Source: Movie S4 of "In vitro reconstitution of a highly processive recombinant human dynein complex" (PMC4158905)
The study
The authors produce the complete human dynein complex in insect (Sf9) cells and use single-molecule TIRF microscopy, among other methods, to ask how dynactin and the N-terminal part of the cargo adaptor BICD2 (BICD2N) affect its behaviour on microtubules.

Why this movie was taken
It belongs to a mixing experiment on the oligomeric state of dynein. Two pools of dynein were labelled separately on the heavy chain, one with TMR (green) and one with Alexa647 (magenta), then mixed with pig brain dynactin and mouse GFP-BICD2N (not shown) at 1 dynein : 2 dynactin : 20 BICD2N dimers, with 2.5 mM ATP. No cells are present. The single panel is a narrow strip along one surface-fixed, stabilised microtubule, which is not shown; its minus end is towards the left and its plus end towards the right. Overlapping green and magenta appear white. There are 300 frames; no clock or scale bar is visible. At the stated camera pixel size of 105 nm the strip would be about 19 µm wide, if not rescaled. The frame interval is not known here.

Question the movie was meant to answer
Do individual dynein spots on the microtubule carry one dye or both, and how does each spot behave over time?

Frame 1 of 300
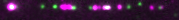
Cytoplasmic dynein is a dimer of two heavy chains, each with an ATP-driven AAA+ motor ring and a stalk that grips the microtubule, joined through a tail that carries the smaller subunits. From other work, mammalian dynein alone rarely walks far. BICD2N, a coiled coil, helps lock the dynein tail onto dynactin's filament, and the resulting complex walks processively toward the minus end.

Because each dynein pool was labelled before mixing, both heavy chains of a dimer should carry the same dye. A complex with one dynein should therefore show only TMR or only Alexa647, while a moving spot with both would suggest two or more dyneins travelling together. Pairs with the same dye would go unnoticed.

Dynein already decorates the microtubule at about a dozen sites, and most separate spots carry a single dye. Both dyes coincide in a large, intense spot nearest the minus end, in one midway along, and in a faint one toward the plus end. The intense one probably holds many dyneins, piled up or aggregated; the others could be shared complexes or neighbours closer than the diffraction limit. An elongated Alexa647 patch probably contains several unresolved dyneins. One TMR spot lies off the microtubule's line, perhaps stuck to glass. Which dyneins are walking, diffusing or stationary cannot be told from a single frame.

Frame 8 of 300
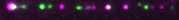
Individual dyneins now show three behaviours: minus-end walking, back-and-forth diffusion and standing still. The clearest walkers are TMR-only. One, just plus-ward of the former Alexa647 patch, overlaps an Alexa647 dynein in frame 3, emerges beyond it and continues alone. Two others, nearer the plus end, also pass Alexa647 dyneins, and those neighbours end slightly plus-ward of where they started. The walkers are probably dynein–dynactin–BICD2N complexes, while the wandering dyneins may be weakly bound, perhaps lacking a full complex.

Brief coincidence of the dyes is therefore often two dyneins passing within the diffraction limit. The faint plus-ward pair noted earlier separated by frame 2, so it was not a shared complex. The Alexa647 patch likewise resolved into separate dyneins. The midway two-dye spot barely moves, so it could be a multi-dynein cluster or stalled neighbours, and the intense minus-ward cluster stays put. The off-axis TMR spot remains fixed, supporting attachment to glass.

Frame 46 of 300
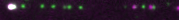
TMR-labelled dyneins keep moving toward the minus end while the cluster there gains TMR signal. It changes from mostly Alexa647 with an off-centre TMR patch to both dyes throughout, as if arriving motors were piling up. By frame 27 a TMR dynein abuts its plus-ward side, and by frame 33 no separate spot remains there. From frame 33 onward, several TMR-only spots shift minus-ward by similar amounts, suggesting walkers at comparable speeds, though crowding leaves some identities uncertain.

Not all dyneins advance. An Alexa647 dynein holds its place through frame 27 while TMR signal overlaps then separates from it, and is gone by frame 33, through detachment or bleaching. Toward the plus end, neighbouring Alexa647 and TMR dyneins linger close together but resolvable.

The midway two-dye spot loses both dyes between frames 13 and 14, after dimming over the previous two frames, with no matching spot moving away. Joint detachment is a likelier explanation than two dyes bleaching independently at the same moment, so those dyneins may have been linked, although chance cannot be excluded. The off-axis spot vanishes by frame 31.

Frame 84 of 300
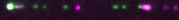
Walking and stationary dyneins now meet repeatedly, so two-dye spots form and dissolve along the microtubule. Toward the plus end, two TMR dyneins hold almost the same places from frame 59 to 71, with only a slight shift that may partly be stage drift. Alexa647 signal coincides with the plus-ward one by frame 78, while a bright Alexa647 spot closes in from the plus end. By frame 84 they form an elongated two-dye patch, probably several dyneins crowded at one site rather than a complex that arrived preassembled.

Other TMR dyneins keep walking: between frames 65 and 71, two probably advance about 2 µm each with little change in spacing, so the track remains passable.

Dyneins also queue against the minus-ward cluster. There, TMR and Alexa647 spots resolved in frame 65 probably merge into a two-dye spot by frame 71, yet only a dimmer row remains by frame 84, through joining the cluster, detachment or bleaching. No two-dye spot can be followed walking a long distance here.

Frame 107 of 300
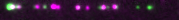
The plus-ward two-dye patch proves to be a temporary crowd of dyneins: it breaks up by frame 92. A bright Alexa647-dominated dynein leaves it and can be followed clearly from frame 95 to 107, covering nearly 6 µm toward the minus end at a fairly steady 0.5 µm per frame. That steadiness fits a processive dynein–dynactin–BICD2N complex. Its brightness could mean several same-dye dyneins or simply more dye. Behind it, a dimmer spot with weak TMR and Alexa647 moves about 1.7 µm minus-ward with both dyes together (93 to 99) before entering a crowd, a possible walking complex with two dyneins.

Between frames 99 and 103 the bright walker passes a stationary dynein, which therefore does not block the track. This Alexa647 spot gained TMR at frames 91 to 93, when TMR dyneins converged on it from both sides, and keeps both dyes through frame 107. It became two-dye on the microtubule, by association or close parking. Two TMR dyneins near the plus end barely move.

The minus-ward cluster becomes TMR-dominant on its outer side at frame 107, but its Alexa647 falls abruptly from full strength one frame earlier, so blinking is more likely than steady bleaching.

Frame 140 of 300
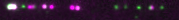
A dynein spot carrying both dyes now walks processively, the clearest candidate so far for two dyneins travelling together. Its weak TMR and Alexa647 signals advance together by about 6 µm between frames 109 and 140, at 0.2 to 0.25 µm per frame before a pause around frames 128 to 133, and remain together as it passes the stationary midway two-dye site around frame 117. TMR trails slightly during fast movement, probably because the dyes were imaged in turn. A complex with two dyneins, or a small aggregate, fits better than chance overlap.

The minus-ward cluster regains its Alexa647 by frame 109, before the bright walker reaches its edge at about 113, so the brief loss was probably blinking rather than exchange. The walker is no longer separate there by 118, while a TMR dynein stays parked just short of the cluster from 129 to 140.

Elsewhere, two-dye spots still form by meeting. Alexa647 at the midway site dims at frames 125 and 126, a slow Alexa647 walker merges there by 129, and one Alexa647 dynein leaves by 140, so partners may have exchanged. A TMR walker halts with Alexa647 at frame 140. Toward the plus end, the outer lingering TMR dynein gains Alexa647 at 117 and holds it, whereas its inner neighbour shows it only briefly.

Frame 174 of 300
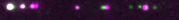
A second two-dye dynein assembly now creeps toward the minus end while keeping both dyes, starting from the spot where a TMR walker halted with Alexa647 at frame 140. This Alexa647-rich spot with weaker TMR moves about 1.3 µm by frame 174 at nearly constant speed. TMR dyneins overlap it between frames 158 and 163 and no longer do by 168, leaving the spot's original mix intact. Physical linkage is therefore likelier than continued chance overlap, although a small aggregate is possible. It is slow: an Alexa647-only walker covers a similar distance between frames 140 and 151. Its slowness may reflect poorly coordinated motors or drag; the movie cannot say. The earlier, faster two-dye walker reaches the parked TMR dynein by about 148 and is no longer separate from the cluster by 152, probably joining its queue.

The persistent two-dye site midway barely shifts, so stage drift cannot explain the creep. Toward the plus end, TMR and Alexa647 partly resolve at frame 157 and overlap again by 163, because the Alexa647 dynein there begins to move minus-ward, about 0.6 µm by 174, past a nearly stationary TMR neighbour. The TMR dynein parked short of the minus-ward cluster remains until Alexa647 coincides with it at frame 174, probably a new arrival.

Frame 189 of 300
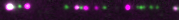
A bright Alexa647 dynein spot walks through stationary TMR dyneins without picking up their dye, so its two-dye phases were overlap rather than lasting linkage. It is the Alexa647 dynein that had shared the outer plus-ward site with TMR for many frames: that TMR neighbour is left behind by about 176. The walker advances about 1.9 µm toward the minus end at a fairly steady 0.12 µm per frame. A second TMR dynein, ahead of it at frame 174, lies within it by 179 and behind it by 181, while barely shifting; by 184 the walker is Alexa647-only. Long co-residence at one site therefore need not mean binding. Its intensity suggests several same-dye dyneins, which this test cannot reveal. It moves about four times slower than the earlier bright walker, perhaps from drag or uncoordinated motors.

The creeping two-dye assembly gains another 0.5 µm and keeps both dyes. However, it dims at frame 184 and brightens in Alexa647 by 187, so its composition may change, which weakens the earlier claim of a stable mix.

Alexa647 leaves the parked TMR dynein by frame 177, so that pairing was transient. Near the plus end, an Alexa647 dynein shifts back and forth, suggesting diffusion, and overlaps TMR by frame 184.

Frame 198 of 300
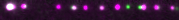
The bright Alexa647 walker keeps the same slow gait, covering about another 1.1 µm at roughly 0.12 µm per frame, so its slowness is a lasting property rather than a pause. A TMR dynein appears close behind it at frame 192, probably landing from solution, and then stays put while the gap widens. Binding near a moving motor is therefore not enough to join it.

Midway, the two-dye site takes in TMR dyneins converging from both sides. Around frame 191 its TMR rises and both dyes shift together by about 0.25 µm toward the minus end, the first clear movement of this long-lived pair and a hint that its dyneins are linked.

Nearest the minus end, a TMR dynein advances about 0.4 µm and is no longer separate from the cluster by frame 195, probably having queued there. The creeping two-dye assembly gains about 0.4 µm with both dyes; their slight offset at frame 198 is no larger than a momentary fluctuation and does not show separation.

Toward the plus end, Alexa647 appears between frames 197 and 198 at two sites that already held TMR dyneins. These two-dye spots therefore formed on the microtubule, whether by landing or fast walking, and show co-occupancy, not preassembly.

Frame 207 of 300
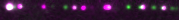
Dyneins keep swapping partners on the microtubule, and most two-dye spots break apart as motors move independently. The pair just ahead of the bright Alexa647 walker splits by frame 199. Its TMR dynein then wanders about 0.7 µm toward the plus end, which suggests diffusion, and meets the oncoming walker by frame 204. The walker continues at about 0.1 µm per frame and carries overlapping TMR by frame 205, so this is a recent encounter that could still be chance overlap. The pair's Alexa647 dynein stays close to its place, and the walker's signal merges with it at 206 and 207.

At the midway two-dye site, a TMR dynein emerges by frame 205 and is about 0.9 µm away by 207, probably walking. Weaker TMR stays behind with the Alexa647, so more than one TMR dynein was probably there.

One of the plus-ward pairings formed around frame 198 loses its Alexa647 within a frame. The creeping assembly gains another 0.4 µm with both dyes together, so linkage remains plausible. Alexa647 spots appearing for only a frame or two minus-ward are probably brief landings.

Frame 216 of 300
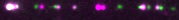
The bright Alexa647 walker again sheds its apparent TMR partner, so the overlap noted at frame 205 was another chance encounter. The TMR dynein emerges behind it by frame 209 and drifts about 1 µm toward the plus end, probably by diffusion, while the walker continues minus-ward at roughly 0.1 µm per frame. The walker also overruns the Alexa647 dynein that lay just ahead: it is still resolvable on the minus-ward side around frame 208, and from 213 a second Alexa647 spot lags behind. This is most simply the overtaken neighbour, so same-dye overlaps can be chance encounters too.

The creeping two-dye assembly advances another 0.3 µm or so and now abuts the minus-ward cluster, probably joining its queue with both dyes. Just plus-ward, an Alexa647 dynein moves about 0.7 µm minus-ward by frame 213, then back, which suggests diffusion.

Dyneins also form a new two-dye site when Alexa647 appears at frame 212 beside a TMR walker that has slowed there. Toward the plus end, a TMR dynein merges with a two-dye spot by frame 211, and the dyes partly separate by 215, again indicating crowding rather than stable pairing.

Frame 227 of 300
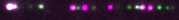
Dyneins continue to separate by behaviour. The bright Alexa647 walker advances about 1.4 µm at its usual pace, while the Alexa647 spot behind it follows until frame 223. It then probably backs about 1.5 µm toward the plus end by 227, suggesting an independent, diffusing dynein. A single TMR spot further plus-ward splits by frame 221: one dynein heads minus-ward, while the other shifts almost 1 µm plus-ward, so same-dye dyneins had shared that spot unnoticed.

Minus-ward, an Alexa647 dynein meets a TMR dynein, overlaps it by 221, and lies on its other side by 223, again favouring chance overlap. The next two-dye site loses Alexa647 by 223, and its TMR dynein probably walks minus-ward into the preceding pair.

Near the plus end, an Alexa647-rich spot creeps 0.8 µm at about 0.07 µm per frame. It leaves its bright TMR neighbour behind, yet once clear of it, from about frame 221, a weak TMR signal moves along with the Alexa647. This is another slow two-dye assembly, again probably several linked dyneins or a small aggregate. The former creeping assembly remains against the minus-ward cluster, supporting queuing.

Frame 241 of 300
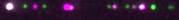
The bright Alexa647 walker has now passed through the two-dye site midway rather than dragging it along. It overlaps the site at frame 234, leads by 239 and is Alexa647-only in front by 241, having covered about 1.9 µm at its usual slow pace, while both dyes stay close to the original site. That site loses nearly all its Alexa647 for frame 229 alone and regains it at 230, probably by blinking, so its pairing was not broken. TMR signal at the site rises from 231 to 235 as TMR dyneins pass, then returns to its earlier level.

At the minus end, the former creeping assembly can no longer be resolved from the cluster by about frame 236, supporting its arrival in the pile-up. Just plus-ward, another two-dye spot separates by 234, with Alexa647 moving minus-ward and TMR staying behind.

Toward the plus end, the creeping Alexa647-rich assembly merges with a parked two-dye spot, where its own dyes can no longer be told apart. The bright TMR dynein behind it creeps about 0.7 µm, so slow motion is not confined to two-dye spots. Farther minus-ward, a TMR dynein probably passes an Alexa647 neighbour by 236, again without staying paired.

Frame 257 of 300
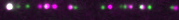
The bright Alexa647 walker carries an extra Alexa647 dynein for a while and then loses it. It had become about a third brighter after passing the midway site; it advances about 1.6 µm by frame 252, while an Alexa647 spot separates behind it from frame 249 and the leading spot falls back to roughly its earlier brightness. That favours separation of a same-dye dynein, probably acquired near the site, over a new landing. A faster TMR dynein passes the midway two-dye site by frame 246, overlaps the trailing Alexa647 at 249 and has left it by 252, another chance encounter. By frame 257 the walker itself overlaps the parked TMR dynein.

Toward the plus end, the creeping Alexa647-rich assembly emerges ahead of the two-dye site by frame 249 and pulls away at about 0.09 µm per frame, so that merger was temporary. A weak TMR signal again moves with it from about 252, as before the merger, which strengthens the case for linked dyneins. The site's remaining dyes are visibly offset at 254 and 257, suggesting neighbouring dyneins rather than one complex.

A TMR dynein abuts the minus-ward cluster at frame 249, and only faint signal remains there by 252, consistent with joining the pile-up. Behind it, Alexa647 shifts both ways, probably diffusing.

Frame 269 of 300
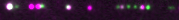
The bright Alexa647 walker again leaves a parked TMR dynein behind, so the overlap at frame 257 was chance. It advances about 1.6 µm at its usual slow pace, probably overrunning an Alexa647 dynein just ahead, and is Alexa647-only by frame 267. A separate Alexa647 spot lies behind it at 269, either shed from it or arriving from the parked site.

A faster TMR walker shows how brief co-localisation arises. It overlaps the midway two-dye site at frame 259, emerges ahead by 261 and probably continues to the parked TMR site by 267, at about 0.35 µm per frame. A second TMR walker repeats the approach and merges at 267. The site's dye mix therefore changes as traffic passes.

Further plus-ward, an Alexa647 dynein moves about 2 µm minus-ward with a halt or small reversal between 265 and 267; a TMR neighbour beside it is gone by 269. The Alexa647-rich creeper gains another 0.9 µm. At the minus-ward cluster, a TMR dynein abuts it at 261 and is not resolved by 263, consistent with more queuing.

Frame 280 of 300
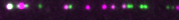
The bright Alexa647 walker keeps closing on the minus-ward cluster, advancing about 1 µm overall with a short halt around frames 275 to 277. Alexa647 neighbours merge with it and at least one separates again, while TMR dyneins end up on both sides, indicating crowding. A TMR dynein ahead of it abuts the cluster at frame 273 and is unresolved by 275, again suggesting queuing.

The midway two-dye assembly returns to its weak TMR level by frame 271 as a TMR walker emerges ahead and probably continues at over 0.4 µm per frame. Both of its own dyes then creep about 0.2 µm minus-ward together, so it is no longer a fixed site. A large two-dye mass appears beside it at frame 275, disperses off the microtubule by 276 and is gone by 278. It was probably a protein aggregate passing close to the surface, and it left the assembly little changed.

The isolated Alexa647 dynein moves about 1.1 µm plus-ward by frame 273. From 276 two Alexa647 spots resolve there: one wanders plus-ward, while the other heads steadily minus-ward at nearly 0.2 µm per frame, so a diffusing and a walking dynein had probably overlapped. Behind them, the two-dye creeper advances another 0.9 µm, overlapping a TMR dynein at frame 271 and leaving it behind.

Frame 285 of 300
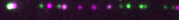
The bright Alexa647 walker finally reaches the minus-ward cluster, and TMR dyneins reach it too. The walker advances about 0.9 µm at a fairly even 0.17 µm per frame, without visible slowing before contact, so any queuing begins only at the cluster itself. A TMR dynein ahead of it abuts the cluster at frame 281. One behind catches up by 282, and by 284 the TMR overlap lies on the walker's minus-ward side. The faster motor probably overtook it, although the queued TMR dynein may contribute.

The midway two-dye assembly creeps on by about 0.2 µm with both dyes. The TMR dynein beside it at frame 280 is gone at 281, and another TMR spot appears ahead at 284 and 285; whether they are one motor passing through cannot be told. New Alexa647 dyneins appear ahead of the assembly from 282. Further plus-ward, one Alexa647 dynein walks steadily minus-ward, another moves about 1 µm in two frames and then stays put, and the two-dye creeper continues at about 0.07 µm per frame.

Near the plus end, one site loses Alexa647 by 282 but keeps faint TMR, and another carries Alexa647 only in that frame: again brief co-occupancy.

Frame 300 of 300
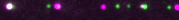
The bright Alexa647 walker has joined the minus-ward cluster and cannot be resolved from it by frame 290, completing its approach. The midway two-dye assembly keeps creeping, about 0.7 µm with TMR and Alexa647 together, which supports linkage after more than 200 frames of shared occupancy. A second Alexa647 dynein walks about 1.5 µm at a fairly steady 0.15 µm per frame into it. Alexa647 already beside the assembly and this arrival merge by frame 297, and the patch then shrinks, suggesting that some dynein left or bleached.

The plus-ward creeper loses its TMR in one step between frames 289 and 290, while its Alexa647 continues at unchanged brightness. That fits bleaching of the TMR, though loss of a dynein is possible. At 295 a diffusing Alexa647 dynein meets it; which of them then moves plus-ward cannot be decided. Nearer the minus end, TMR and Alexa647 dyneins overlap, separate and overlap again before a TMR dynein alone remains, about 0.8 µm plus-ward of its frame 295 position, consistent with diffusion.

A TMR dynein probably passes a parked TMR neighbour between 286 and 289. At the end, most separate dynein spots carry one dye; most two-dye spots reflect encounters, with a few persistent exceptions, and same-dye pairs remain undetectable.

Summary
Dynactin and the BICD2N coiled coil are known to turn human dynein into a processive, minus-end-directed motor. On this microtubule, dyneins walked, diffused or parked throughout. Early walkers were mainly TMR-only (frames 1-8). One bright Alexa647-dominated dynein covered nearly 6 µm at about 0.5 µm per frame (95-107), whereas another kept to 0.1-0.2 µm per frame from frame 174 until it merged with the minus-ward cluster by 290. Walkers passed parked dyneins without being blocked, and diffusing dyneins reversed direction, so two-dye spots kept forming and dissolving. A few two-dye spots nevertheless moved with both dyes. One walked about 7 µm (109-145); one crept into the cluster (140-236); one plus-ward creeper advanced about 5 µm (221-289). A fourth, midway, formed when Alexa647 landed by frame 79 and TMR joined at about 92. It stayed put until about 190, then shifted and crept, ending 2 µm from where it began. The minus-ward cluster was present from frame 1, gained TMR by 46, and repeatedly took in arriving motors, which probably piled up there. Speeds and distances assume the strip was not rescaled; the frame interval is unknown.

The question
Most resolved dynein spots carried one dye, including the clearest fast walkers (frames 3-8, 140-151), as expected for complexes with a single dynein dimer. Most two-dye spots were encounters: dyneins passed and separated at 174-184, 204-209, 234-241 and 257-267. The minority that moved with both dyes, over tens of frames and through other dyneins, is hard to explain by chance and probably holds two or more linked dyneins, although small aggregates are possible. In other work BICD2 may favour recruiting a single dynein to dynactin, whereas some adaptors prefer two (PMC7655957), which fits a mainly one-dye population. The movie answers partly. Individual behaviour is clear, but same-dye pairs are invisible, neighbours within the diffraction limit merge, crowding obscures identities, and one microtubule gives no reliable fraction.

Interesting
1. Dyneins walked at distinct speeds on one track, from under 0.1 to about 0.5 µm per frame. Three of the four persistent two-dye movers were slow, at about 0.03-0.09 µm per frame, but single-dye spots also crept and one two-dye spot walked at 0.2-0.25 (109-128). Slow motors may be several poorly coordinated dyneins, small aggregates or motors lacking full activation. The difference is clear; its cause is a guess. Test: image GFP-BICD2N and labelled dynactin together, and count bleaching steps against speed.

2. The minus-ward cluster persisted while motors joined it (249-252, 285-290). Dynein may be retained at the microtubule end, or may queue behind an aggregate. Joining is likely; the site's identity is uncertain. Test: label microtubule polarity, bleach the cluster and measure recovery, and compare with and without BICD2N.

3. Walkers passed parked dyneins (99-103, 174-184), and the midway two-dye pair stayed put for about 100 frames before it began to creep with both dyes. Passing probably reflects use of different protofilaments; the late creep suggests motors that were stalled or incompletely activated rather than a fixed lattice defect. Passing and creep are well supported; the explanations are speculative. Test: track sideways steps at high resolution, and ask whether adding activators such as LIS1 releases parked pairs.

